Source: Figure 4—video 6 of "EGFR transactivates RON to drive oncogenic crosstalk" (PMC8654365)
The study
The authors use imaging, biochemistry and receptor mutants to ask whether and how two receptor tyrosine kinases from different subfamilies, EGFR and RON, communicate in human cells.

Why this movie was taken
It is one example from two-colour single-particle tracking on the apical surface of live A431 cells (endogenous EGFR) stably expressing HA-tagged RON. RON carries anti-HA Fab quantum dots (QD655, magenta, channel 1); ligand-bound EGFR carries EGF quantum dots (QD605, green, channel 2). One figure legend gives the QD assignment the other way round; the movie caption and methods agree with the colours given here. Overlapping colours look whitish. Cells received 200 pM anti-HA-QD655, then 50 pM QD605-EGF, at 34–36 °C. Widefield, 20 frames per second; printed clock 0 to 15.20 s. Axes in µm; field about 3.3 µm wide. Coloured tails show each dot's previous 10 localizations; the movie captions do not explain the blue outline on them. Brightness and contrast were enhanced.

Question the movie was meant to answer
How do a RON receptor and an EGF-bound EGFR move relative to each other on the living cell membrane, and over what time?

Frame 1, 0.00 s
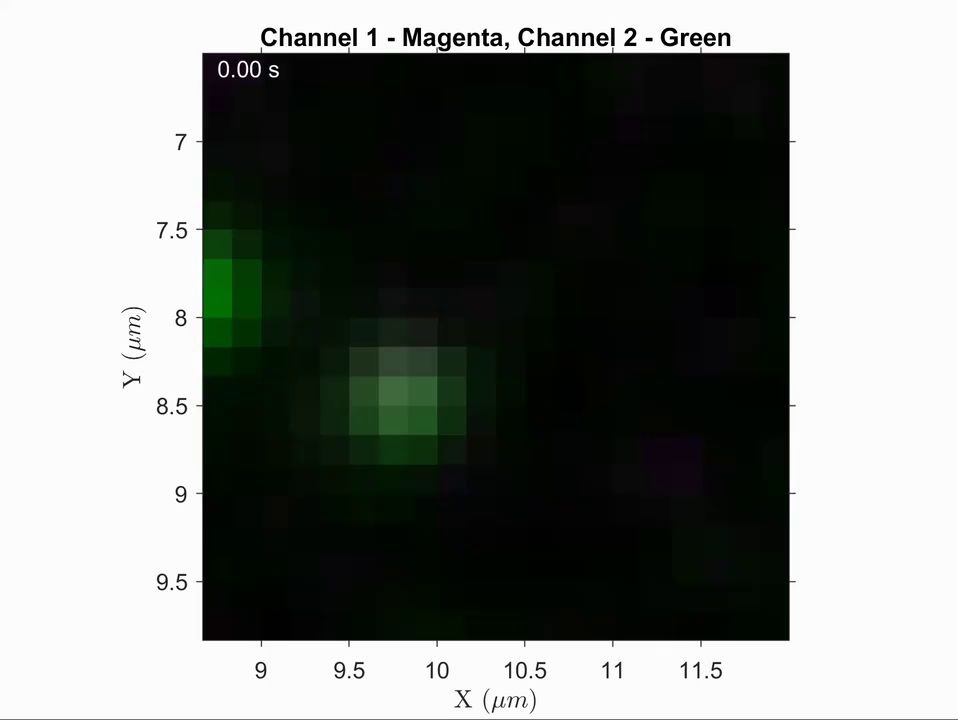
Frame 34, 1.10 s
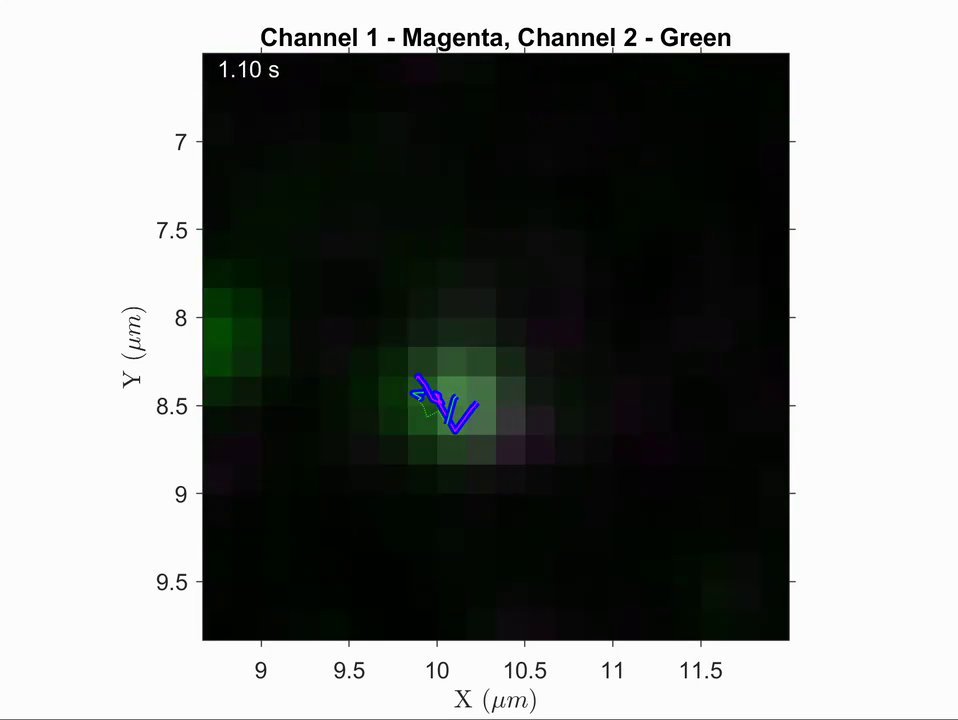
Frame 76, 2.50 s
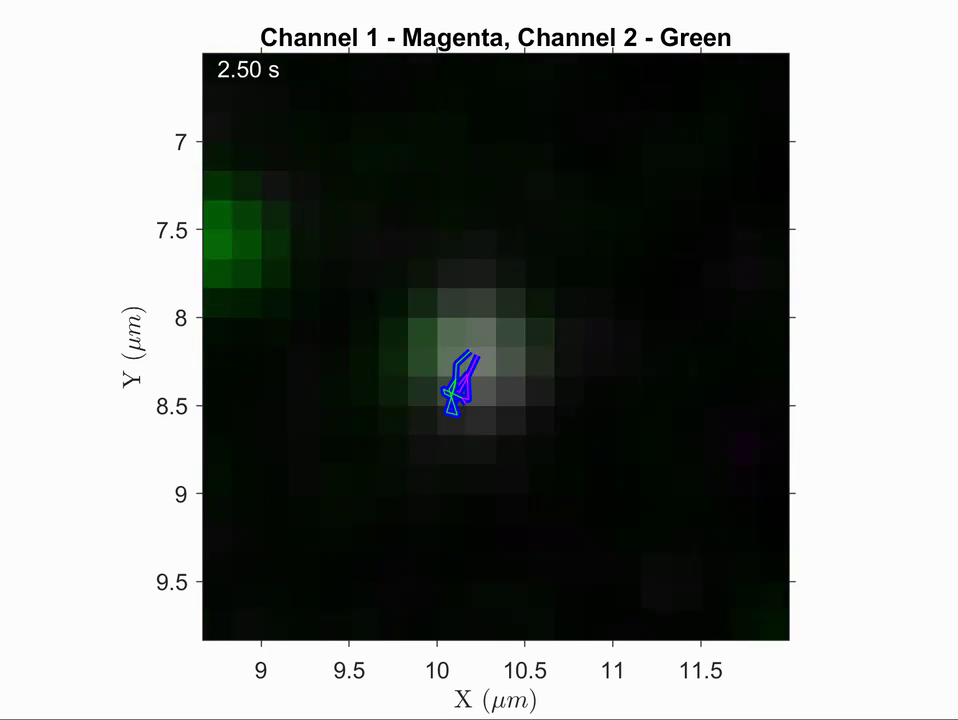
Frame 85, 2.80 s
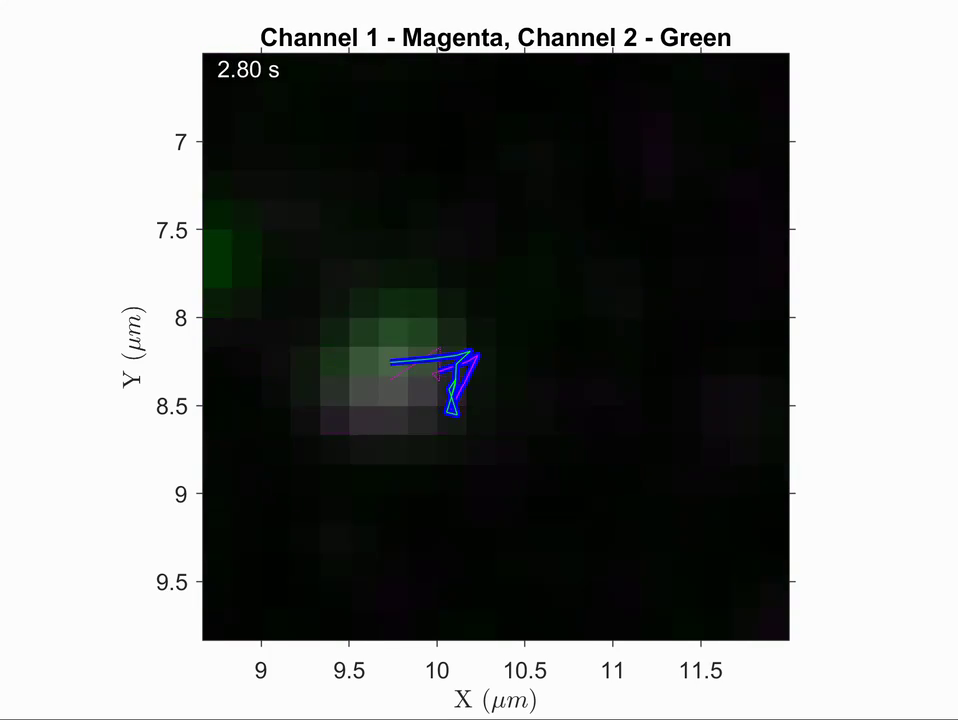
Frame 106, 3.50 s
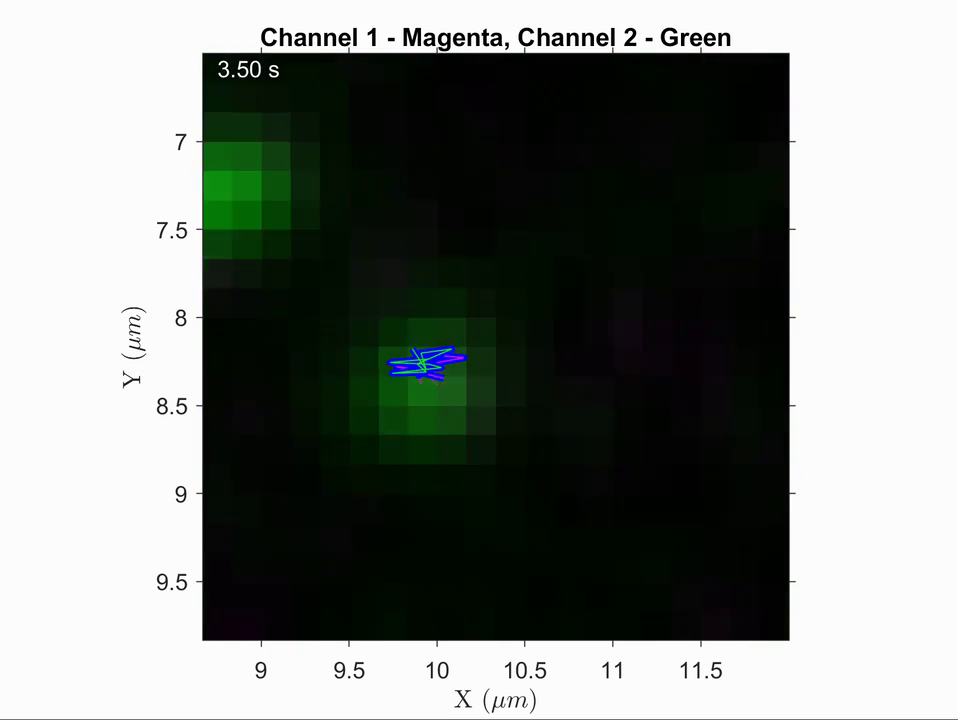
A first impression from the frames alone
EGFR and RON from different receptor families travel together for the whole 15.2 s, with no MSP mentioned. Seen: the two signals overlap from the first to the last frame and share turns, loops and leaps. My earlier step comparison gave a correlation of about 0.83 per axis. Established: independently diffusing receptors normally part quickly, and RON's usual ligand is MSP. Inference: one complex, direct or bridged, carries both, and its lifetime exceeds the record because neither start nor end is seen. The persistence suggests a hold much stronger than chance encounter. Whether EGF is needed cannot be told, since the pair already exists at 0 s.

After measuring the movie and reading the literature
Two different growth-factor receptors travel together for 15 seconds
In one of three published examples, a RON receptor and an EGF-bound EGFR on a living cancer cell move as a single unit for at least 15 seconds, apart from brief blinks of the labels, but the authors already show this very pair as a long-lived case of contacts that on average last about 2 seconds.

First, what could not be tested: no movie opened replaces RON with an unrelated membrane protein, and one pair gives no off-rate. Strong, long co-motion was found in one of three EGFR/RON movies; in the other two the contacts last about 2 and 4 s and step correlation is absent or uninformative (-0.29/-0.09 and 0.22/-0.08). The claim is therefore about one pair.

For that pair the observation holds. I rebuilt the camera pixels, removed playback duplicates (305 real frames), masked the drawn tails and fitted each colour separately. Both dots are found in 286 frames, with a median separation of 54 nm and a maximum of 160 nm. Steps correlate at 0.83 in each axis, as the first reader said, and none of 54 one-second windows falls below 0.56. The overlap is not literally continuous: RON blinks off for about 0.6 s near 7 s and 0.25 s near 9.3 s, so the link is inferred there.

The artefacts fail. A neighbouring EGF dot does not share the motion (0.14/0.09), so it is not drift; green leaks into magenta by about 2%. Sliding one trace against the other, which mimics two receptors roaming the same patch, gives at most 0.17. Simulated free receptors part within a second. The separation stays bounded while the pair's own excursion grows about fivefold.

The best reading, an inference, is one tethered complex, direct or bridged. Cause, EGF dependence and mechanism are untested, and a moving cluster tens of nanometres wide would look the same.

None of this is new. Figure 4-figure supplement 4 plots this same pair as an approximately 16-s dimer, and the video caption calls it long-lived. The paper already has the population correlation and the hidden Markov model the first reader proposed: 0.49 per second, about 2 s on average. It also reports that EGFR drives RON without MSP and that the receptors co-precipitate without EGF. Long and short EGFR/EGFR dimers were seen in A431 cells (PMC3661486), MET-EGFR complexes are known (PMC7215329), and a syndecan complex holds EGFR with RON (PMC9190016).

What remains is modest. At the published rate a 15.2-s survivor has probability 0.0006, or 6% in a hundred events. A rare stable class is possible, but a chosen example from an unstated number of events explains it as easily. One housekeeping finding: video files 2 to 4 do not match their captions, and the file named video 2 shows RON/RON.

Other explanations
1. Both held in one very small moving nanodomain or protein cluster without touching: about 13%. FOR: EM co-clusters, which the authors say cannot tell binding from co-confinement; confined pair (principal sd 116/144 nm) with reverting steps (-0.28/-0.27). AGAINST: ordinary shared confinement is mimicked by the shift null, at most 0.17; the structure itself must move and be tens of nm across (inference).
2. Both ride one waving protrusion: about 6%. FOR: large shared jitter, mean 2D jump about 100 nm per frame, and a weak shared change of spot width (r 0.37). AGAINST: separation bounded for 15 s; nearly isotropic motion. No cell image in the movie to check.
3. Probe artefact, one label bridging both or dots stuck together: about 3%. FOR: both probes are biotin conjugates. AGAINST: HA-dots were washed before EGF-dots; pairs in video5 and video4 separate. Not excluded for this pair.
4. Drift, crosstalk or chance overlap: under 1%, rejected by neighbour, crosstalk, shift and free-diffusion tests.

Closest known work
Nearest: PMC8654365 (the source, opened): same pair, same conclusion, plus population kinetics. Nothing is left as new; only the unexplained length of this one event against the 2-s mean.
- PMC3661486 (passages opened): QD-EGF-EGFR on live A431 shows long-lived and transient dimers with sustained correlated motion; same method and behaviour, but EGFR/EGFR.
- PMC7215329 (passages opened): MET, a RON relative, forms heteromeric complexes with EGFR by DNA-PAINT and slower tracking; different receptor, no paired two-colour dwell time in the passages read.
- PMC9190016 (passages opened): EGFR and RON in one syndecan-2/4 complex by immunoprecipitation; supports a bridged option, no tracking.
- PMC7018998, PMC4375452 (search listings only, not opened): long-lived mobile ErbB3 associations; EGFR dimer stability.

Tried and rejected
- Crosstalk: rejected, 1.8% median; correlation 0.79/0.78 after subtracting 10%.
- Common drift: rejected, neighbour 0.14/0.09.
- Independent motion in one domain: rejected, shift null at most 0.17.
- Hidden episode of separation or independent motion: none in 54 rolling windows (minimum 0.56); not testable while magenta is dark.
- Repetition of strong co-motion in other EGFR/RON contacts: not found, 0 of 2.
- My earlier use of file 'video2' as an EGFR/RON control was wrong: it is RON/RON by clock, axes and stills; corrected here. Its relative MSD used fits that can lock onto noise when a dot is dim.
- Fast-moving complex as a new point: mean 2D jump about 100 nm against about 49 nm in Figure 4F at small separation; this goes against 'typical complex', but the paper's jump definition was not verified.
- One script failed on fit bounds and was rerun.

